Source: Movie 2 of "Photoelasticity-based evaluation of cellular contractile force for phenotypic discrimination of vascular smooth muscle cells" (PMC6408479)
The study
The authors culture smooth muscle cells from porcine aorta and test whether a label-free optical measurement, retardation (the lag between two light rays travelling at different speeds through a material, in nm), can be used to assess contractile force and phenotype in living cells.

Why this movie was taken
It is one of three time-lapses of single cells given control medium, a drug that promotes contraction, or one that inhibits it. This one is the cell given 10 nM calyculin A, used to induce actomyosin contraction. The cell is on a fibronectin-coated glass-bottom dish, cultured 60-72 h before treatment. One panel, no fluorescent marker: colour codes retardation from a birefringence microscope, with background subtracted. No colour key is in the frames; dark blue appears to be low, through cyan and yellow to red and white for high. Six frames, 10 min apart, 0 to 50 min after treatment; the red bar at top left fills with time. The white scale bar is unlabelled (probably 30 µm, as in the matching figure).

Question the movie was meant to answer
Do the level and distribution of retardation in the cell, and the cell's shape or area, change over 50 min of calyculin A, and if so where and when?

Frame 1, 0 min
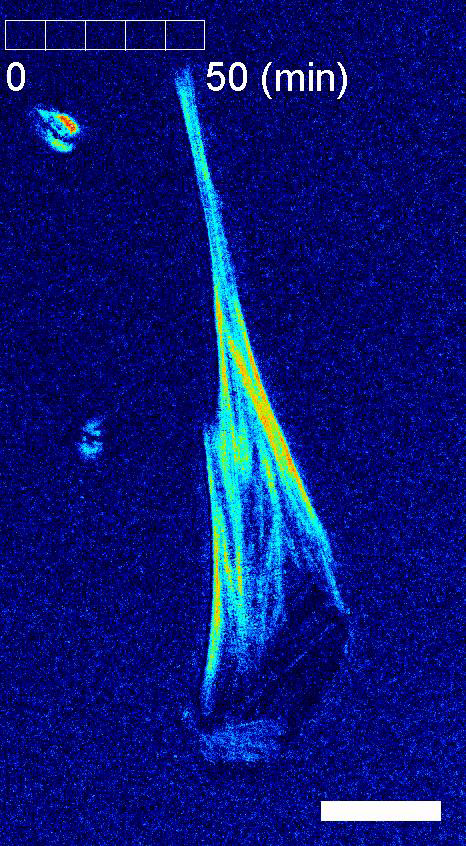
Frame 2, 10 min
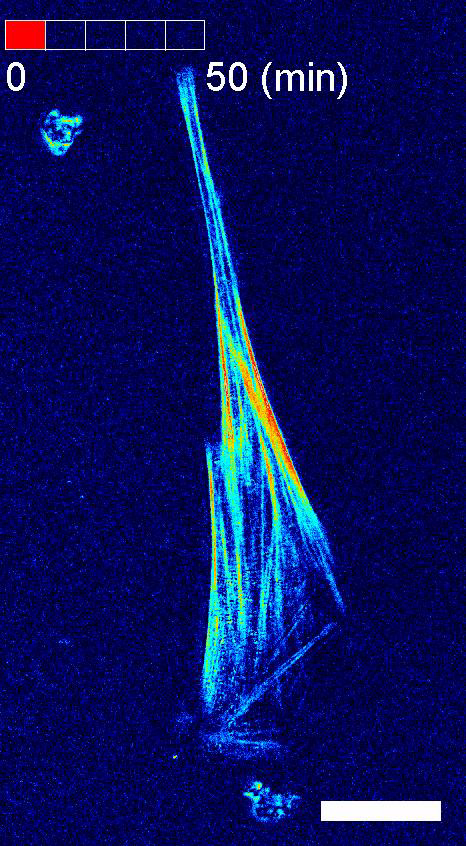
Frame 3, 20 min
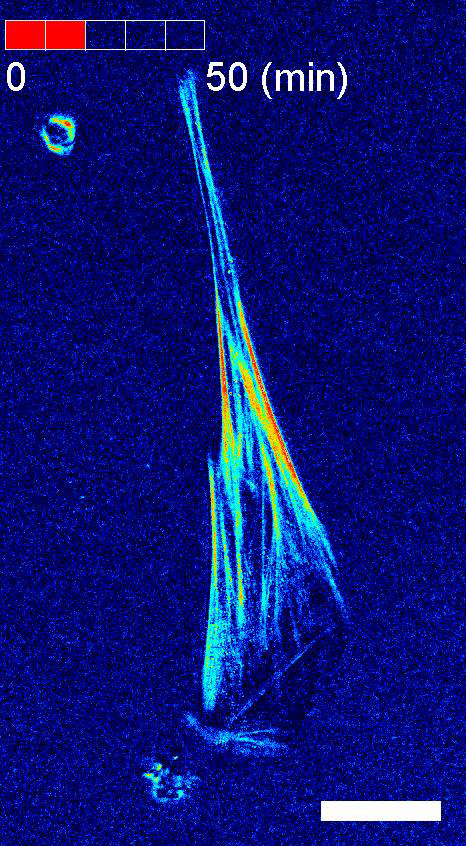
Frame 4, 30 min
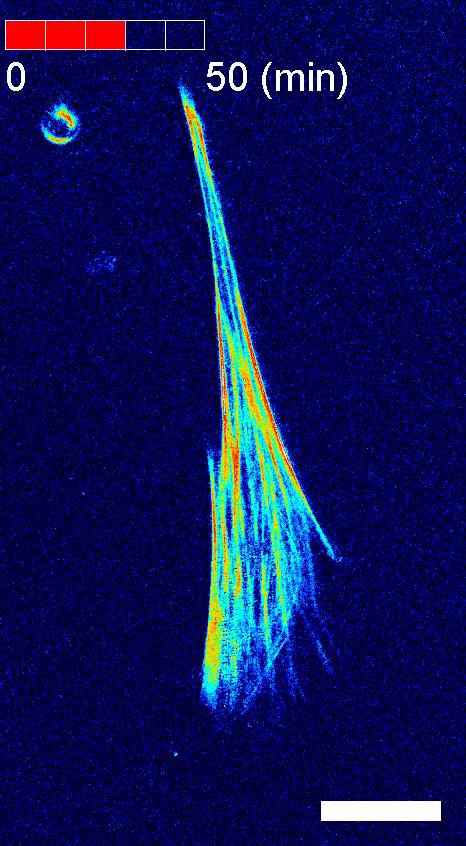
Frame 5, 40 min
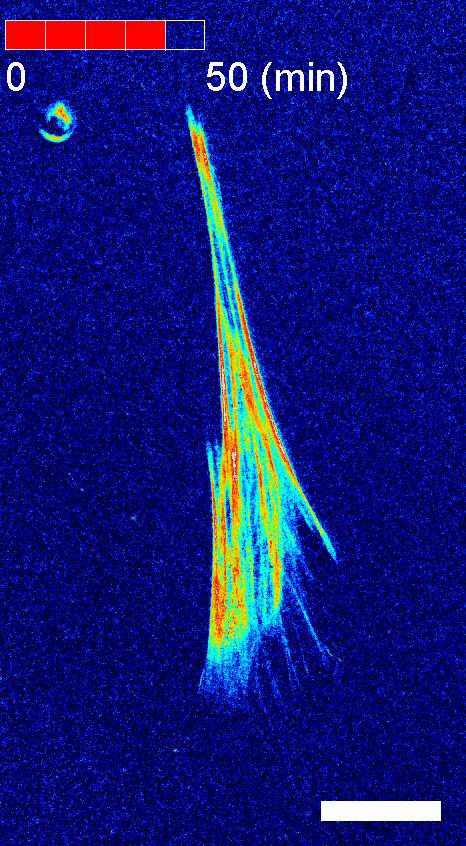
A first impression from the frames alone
Failure of one shared corner anchor may end the isometric phase, letting the oblique fibre pivot toward the long axis. Seen: at 10 and 20 min the oblique cable's tail and the upper end of the oblique fibre point to the same fan corner. By 30 min both have left it. The tail has shortened by roughly 15 µm (if the bar is 30 µm), and the remaining piece of the oblique fibre lies steeper, closer to the long axis, with its lower end near the old foot. The notes treat these as separate losses and describe the fibre only as shortened. Inference: one adhesion cluster gave way, so the cable retracted and the fibre swung about its remaining anchor. Loss of the transverse strands in the same interval could be load passing to neighbouring anchors. The 10 min interval hides the order, and the steep piece at 30 min could be a different strand.

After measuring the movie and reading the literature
Two corner fibres vanish; a pivot stays unproven
In one muscle cell made to contract by a drug, two fibres pointing at the same corner disappeared within the same ten minutes, and a steeper piece seen afterwards may be the old fibre swung round or a different strand; six pictures cannot decide.

First, what cannot be tested: adhesions are not marked, frames are 10 min apart, and this is one event in 1 of 1 calyculin A cells. Neither other movie has such a corner. Corner failure, load transfer and cause by the drug are therefore inference.

What is seen is real. At 10 min, the inner tail of the flank cable and the thin oblique fibre point at the same fan corner, their tips 3.3 µm apart. Between 20 and 30 min both vanish, as do the transverse strands at the foot. The 30 min background is quieter than the 20 min one, so lost sensitivity is not the reason.

The cable half of the story is weakened. The cable already had an outer branch beside the tail, traced in 3 of 3 frames before the event. Its tip stays within about 1 µm from 10 to 50 min, and the result holds at 2-4 SD thresholds, within 1.5 µm. The apparent 15 µm shortening is loss of the inner tail beside a branch that did not move.

The pivot half stays open, and one test went against my first reading. A strand lay within 0.5 µm of the steep piece's line at 10 min, which suggested that the piece was simply that strand; random fan lines match so well in 3.9% of placements. But at 20 min the line is empty (prominence 1.8, background limit 19), although the main fibre kept 65-90% of its strength. Measured about the piece's lower end, the dominant angle is 44° at 10 and 20 min and 60° at 30 min, with the old angle empty. A swinging fibre would look like this. So would loss of one strand and arrival or return of another, and the visible piece would have to be some 30% shorter or partly hidden in the bundle.

I favour loss of badly anchored strands during lamella retraction, with the steep piece being another strand, at about 60%; a pivot about 28%; the full shared-anchor story about 15%.

The paper prints this cell in Fig. 2b at 0, 10, 30 and 50 min, so the loss is visible, but it discusses only retardation and area. The nearest opened work reports disassembly of stress-fibre parts lacking tension while contractile bundles persist, in U2OS cells. What remains new is a possible, unproved swing of one fibre in one cell; interest is low.

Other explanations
1. The oblique fibre pivoted about its lower part after its upper end let go. FOR: angle scan 44°, 44°, 60° with the 44° line emptied; common lower end. AGAINST: a strand was on the new line at 10 min; the visible piece, about 80 px against about 117 px before (arithmetic on fitted points), would have to shorten by about 30% or run hidden into the axial bundle; the lower stretch of the old line keeps weak signal (38), not expected of a clean swing of that stretch unless the hinge lies higher. About 28%. 
2. Complete story: one shared adhesion failed, releasing cable tail and fibre, which pivoted. FOR: converging lines, same interval. AGAINST: 3.3 µm tip gap, 10 min sampling, no adhesion marker, distant simultaneous losses; the apparent cable recoil is mostly a stationary neighbouring branch. About 15% (inside rival 1). 
3. Corner adhesion failed without a pivot: not excluded; part of the best explanation. 
4. Artefact. Background SD varies (26 at 20 min, 15 at 30 min), but loss occurs in the quieter frame; drift is about 1 µm and corrected. Defocus or birefringence loss by disassembly cannot be separated from detachment. About 12% for a mainly optical cause.

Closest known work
Nearest opened: PMC4714978 (Tojkander et al. 2015, eLife). In U2OS cells, fibres or fibre regions not under myosin tension disassemble and their adhesions shrink, while contractile bundles persist. Same: selective loss of some strands while axial ones persist. Differs: cell type, no calyculin, labelled actin; tension on this oblique fibre is unknown. Also opened: PMC6408479 (source; same cell, area and retardation only), PMC3312244 (review; stress-fibre contraction retracts the trailing edge), PMC4812326 (mechanical probing of peripheral fibres; disrupting adjacent adhesions led to progressive detachment). Not opened: PMC4559901 (laser-severed fibres retract; abstract). Left as new: only a possible swing of one fibre about its lower end in one cell, unproved. Ten title/abstract searches found no such report, which is weak evidence of absence.

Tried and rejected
My earlier firm claim that the steep piece simply is the 10 min companion strand: weakened by its absence at 20 min and withdrawn as shown. Jet inversion left large colour residuals, so summed RGB was used; values are not nm. Top-tip measures in checks were clipped by the region boundary or label, so no early top-retraction claim. Left-bundle foot jumped between strands: discarded. Automatic end-finding for the oblique fibre failed at 0 and 20 min and for its lower end. Outer-tip threshold at 8 SD fails at 0, 20 and 50 min. Tests needed and not possible here: adhesion marker, 10-20 s sampling, slow-axis data, more calyculin cells.

